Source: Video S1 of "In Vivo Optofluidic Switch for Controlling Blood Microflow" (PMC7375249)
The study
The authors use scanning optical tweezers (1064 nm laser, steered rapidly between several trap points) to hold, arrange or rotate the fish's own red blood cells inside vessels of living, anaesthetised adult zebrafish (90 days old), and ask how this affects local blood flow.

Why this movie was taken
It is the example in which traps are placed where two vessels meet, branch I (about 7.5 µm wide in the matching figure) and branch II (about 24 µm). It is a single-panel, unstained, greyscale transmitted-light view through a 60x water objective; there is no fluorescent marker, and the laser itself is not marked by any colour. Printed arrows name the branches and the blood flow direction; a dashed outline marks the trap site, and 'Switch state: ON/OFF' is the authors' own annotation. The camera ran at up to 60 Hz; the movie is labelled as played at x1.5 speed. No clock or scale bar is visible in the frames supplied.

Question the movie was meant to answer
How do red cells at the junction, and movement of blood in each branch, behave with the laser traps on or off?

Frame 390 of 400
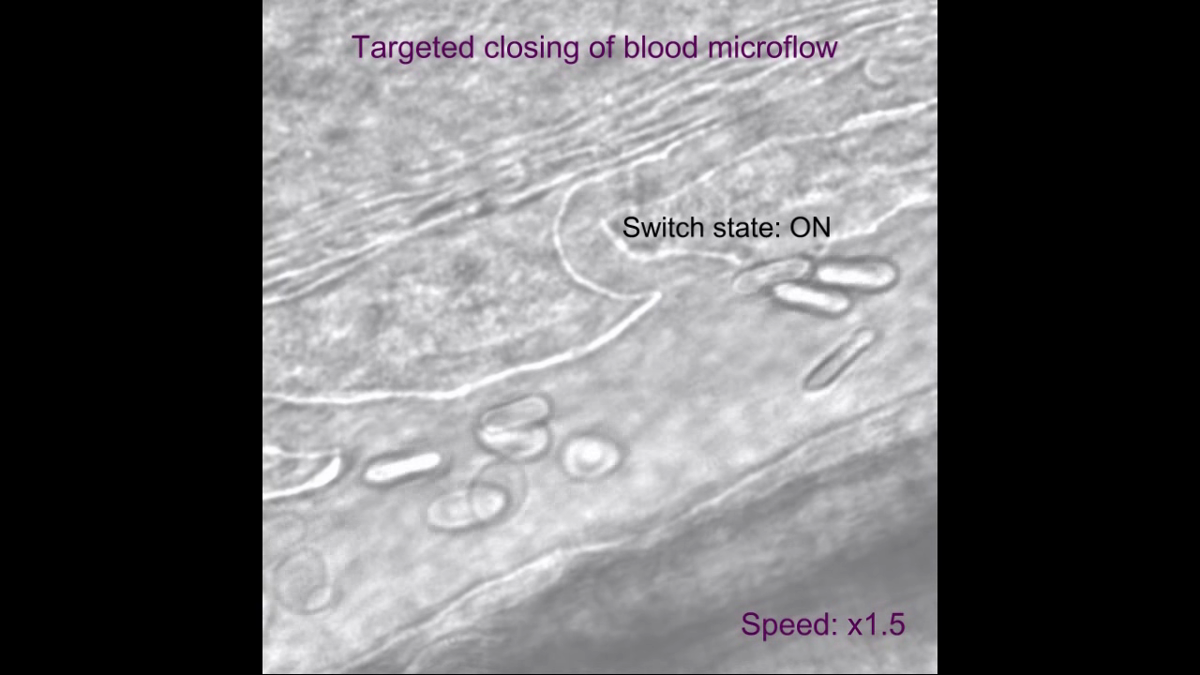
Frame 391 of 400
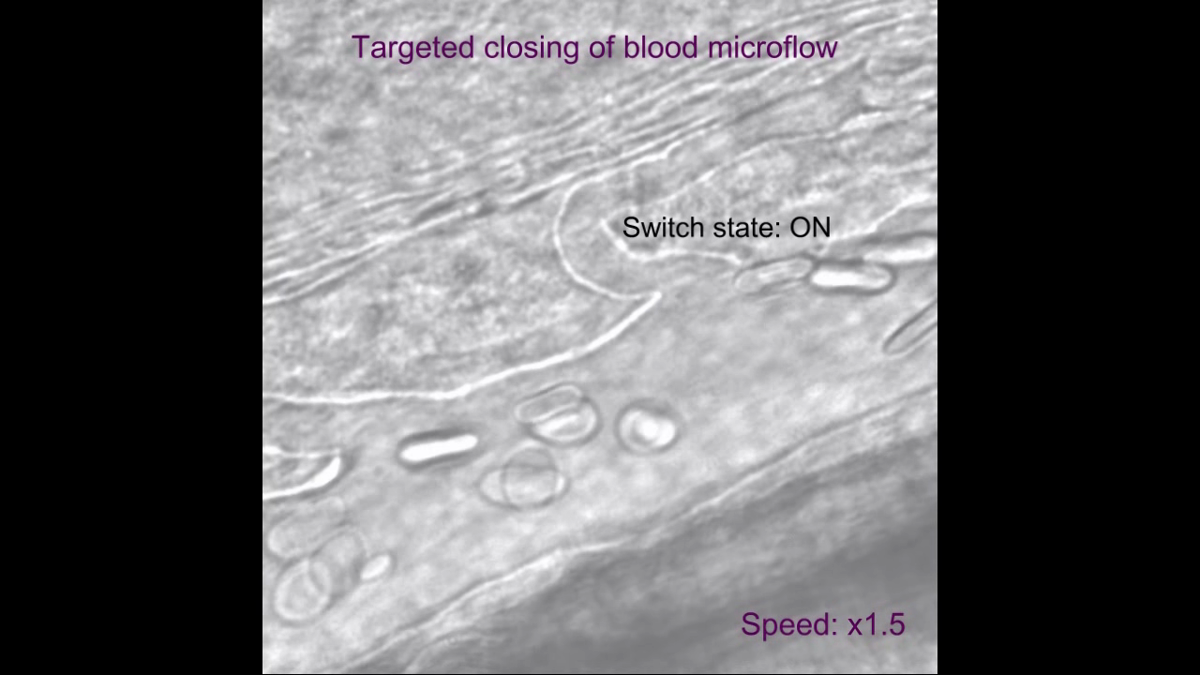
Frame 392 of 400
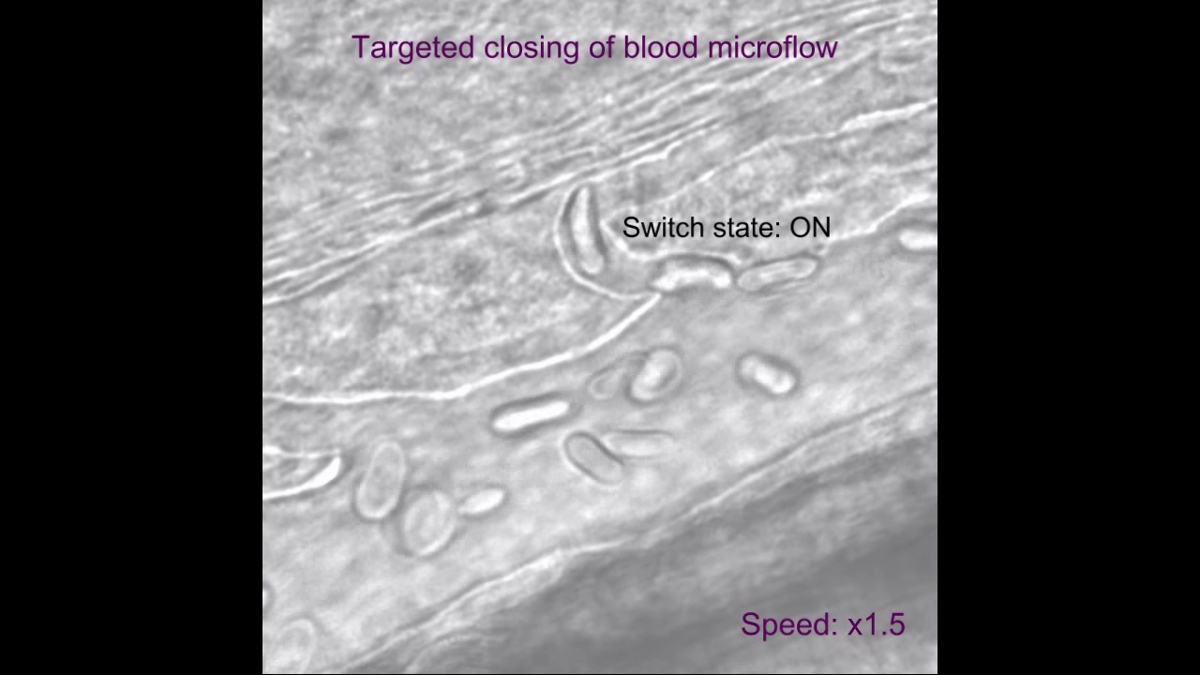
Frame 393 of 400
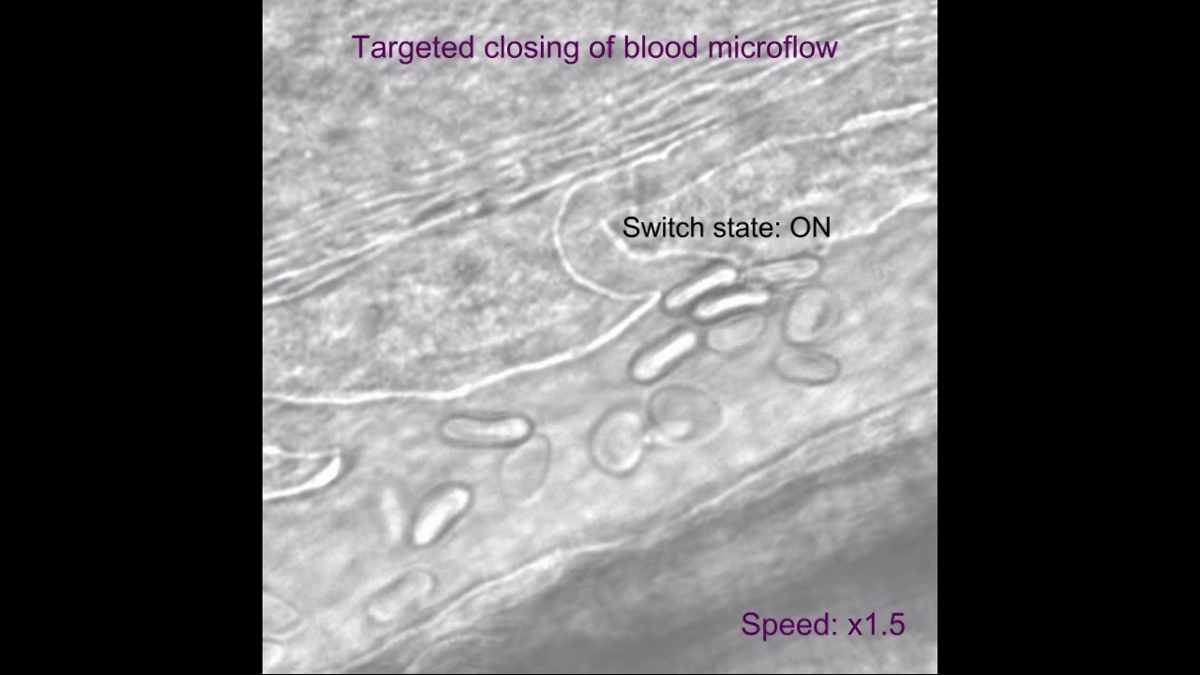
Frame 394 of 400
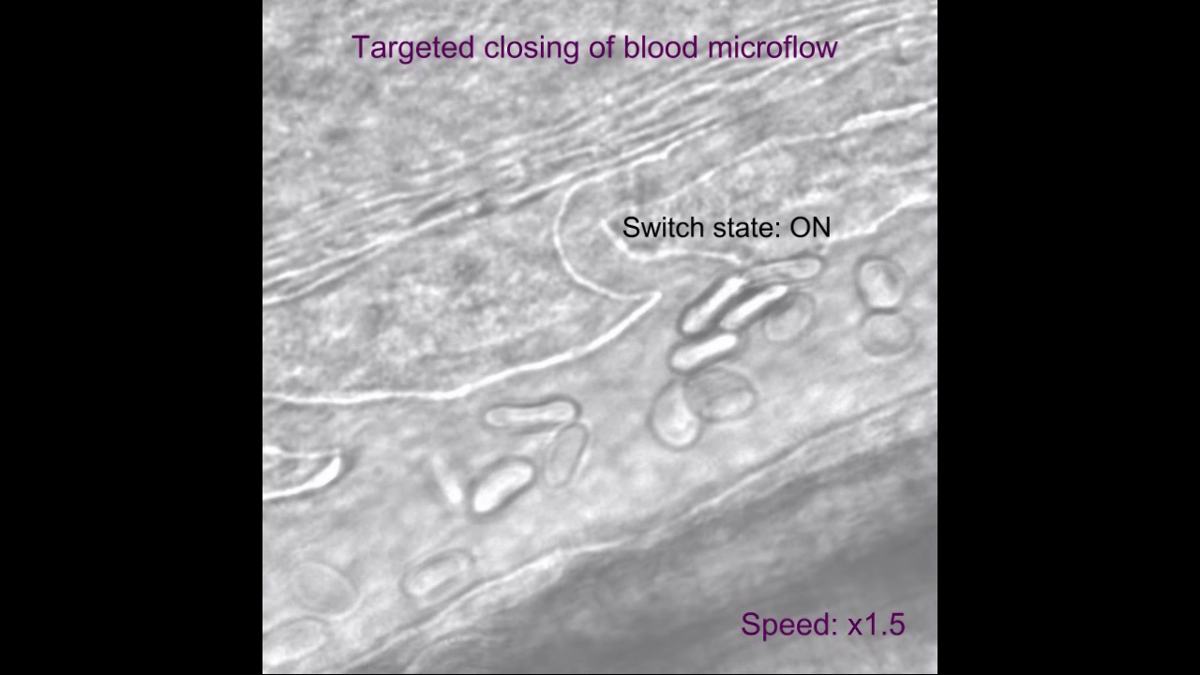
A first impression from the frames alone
A red cell from branch I lingers at the lip after release, where the downstream part of the trap had been. Seen: with the label at ON, one cell from branch I stays at the lip for about 15 frames. Other cells pass or bunch around it, and then it tilts and creeps away. It lies almost exactly within the downstream half of the former trap outline. Three explanations compete: weak contact with endothelium (perhaps altered by laser or pressing cells), very slow near-wall flow at the corner, or a residual weak or unblanked trap. The laser is invisible, so the third cannot be excluded. Cells also turned or bunched beside this lip at about 92-120, which favours a feature of the site. That period also followed trapping, so the movie holds no untrapped baseline. Lingering at diverging bifurcations is described in earlier work (PMC11480766, cited in my summary); this junction converges.

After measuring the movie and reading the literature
One red cell stalls at former trap site
After a laser-held plug of red cells in a fish vessel broke up, one newly arriving red cell stalled and crept for about 1.5 seconds at the former trap site, perhaps because the laser had been turned down rather than off, but no laser record is available to prove it.

The laser power during these frames, which would decide the cause, is not recorded in anything supplied. What follows is a confirmed observation with an inferred cause, in one cell.

At frame 381 a red cell leaves branch I, pivots at the downstream lip, and from 384 to 388 hardly moves, about 1 pixel per frame. It then flattens against the wall and creeps off at 3-9 pixels per frame, leaving at 399-400. No frames are frozen and the wall is steady to 0.2 pixel. Other cells stream past. At about 0.1 s per frame, stall plus creep lasts about 1.5 s.

During the first opening, which the paper attributes to laser removal, 0 of roughly 12 cells at the mouth stayed more than about three frames, though some pivoted on the same lip. After the second opening, 1 of roughly 7-10 did. These eye counts are too small to separate the openings. They do show that the earlier bunching cited by the first reader is not equivalent lingering.

The paper's text makes a weakened trap the leading explanation, at about 55%. The second opening was reached by lowering the power until the plug 'was finally broken at P = 100 mW', close to the stated trapping threshold, where cells easily escape. 'Switch ON' means the vessel is open, and the label does not follow the laser: removal is put at 4 s but the label changes at 6 s.

Several results go against this. A general sentence says the laser was removed on opening. The cell stalled about 20 pixels upstream of the last trapped cell and drifted through that place without being pulled back. Its core brightness was intermediate during the stall, and its rim contrast stayed unlike the trapped cell's. A plug cell at frames 45-63 and cells in Video S2 also left slowly with the laser reportedly removed. These fit the main rival, slow near-wall flow with contact at another depth (about 33%). Laser-altered adhesion (about 9%) has no direct support: there is no endothelial marker, and the first release showed no such stall.

The stall did not repeat in a newly arriving cell in 0 of 2 other movies; one of them has too little flow to test it.

Lingering from cell-wall contact is known at diverging bifurcations, and sub-capture pulling by tweezers is known at junctions. The nearest paper is the source itself. What is left as new is one undescribed cell, and a minor caution: the final ON period should not be assumed to be a laser-free baseline.

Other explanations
1. Slow near-wall flow with wall contact, a site feature (about 33%). For: the cell overlaps passing cells, so it is at another depth; rods at frames 99-122 pivot on the same lip; a plug cell crept out at frames 45-63 after the stated removal at 4 s (though its label still read OFF, and it was wedged while branch I had no flow); slow departures in Video S2. Against: 0 of roughly 12 earlier cells stayed more than about 3 frames; cells beside the same wall at 65-66 and 390-391 move tens of px/frame. Its depth and local flow are unmeasured.
2. Weak adhesion to endothelium altered by laser or pressing (about 9%). For: still, then leaving. Against: the first opening, also after trapping, gave 0 of roughly 12; the cell slides and rotates with no visible fixed anchor; the authors report no visible damage at 200 mW for 20 min. Untested: no endothelial marker.
3. Low-flow part of the heartbeat alone (about 3%). For: branch I discharged little at 383-386 and creep quickened with the burst at 389-395. Against: branch II cells kept moving; no clean period was found.
4. Frozen frames or drift: excluded.

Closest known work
Nearest: PMC7375249 (source, opened): partial trapping and easy escape near 100 mW, at this junction. Left as new: only this one undescribed newly arriving cell that stalls after the plug broke.
PMC11480766 (opened, passages): red cells stuck at the apex of a diverging microchannel bifurcation through cell-cell and cell-wall contact, lingering frequency 0.11; similar stall, but diverging, in vitro, no laser.
PMC13351919 (opened, passages): in vivo lingering at bifurcations reduced by cell rigidity; no laser.
PMC9331193 (opened, passages): tweezers deflect passing red cells at mouse-ear junctions with a critical power; different geometry and aim.
PMC4802177 (opened, passages): zebrafish larvae, trapped red cells and particle-endothelium tethers; no post-release red cell dwell in the passages read.

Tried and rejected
Frozen frames and drift: rejected. Heartbeat period by autocorrelation and Fourier: no clean period. Automatic tracking through overlaps: unreliable at 389-390 and 394-396. Bunching at 92-120 as equivalent dwell: rejected, at most about 3 frames per cell. Brightness as proof of trapping: dropped, because core is only intermediate during the stall and rim contrast disagrees. Finding the cell in Fig 2b: resolution too low. Using the ON/OFF label as a laser record: rejected, because the paper puts laser removal at 4 s while the label changes at frame 61 (6 s), and the trap outline returns at frame 134 under an ON label.

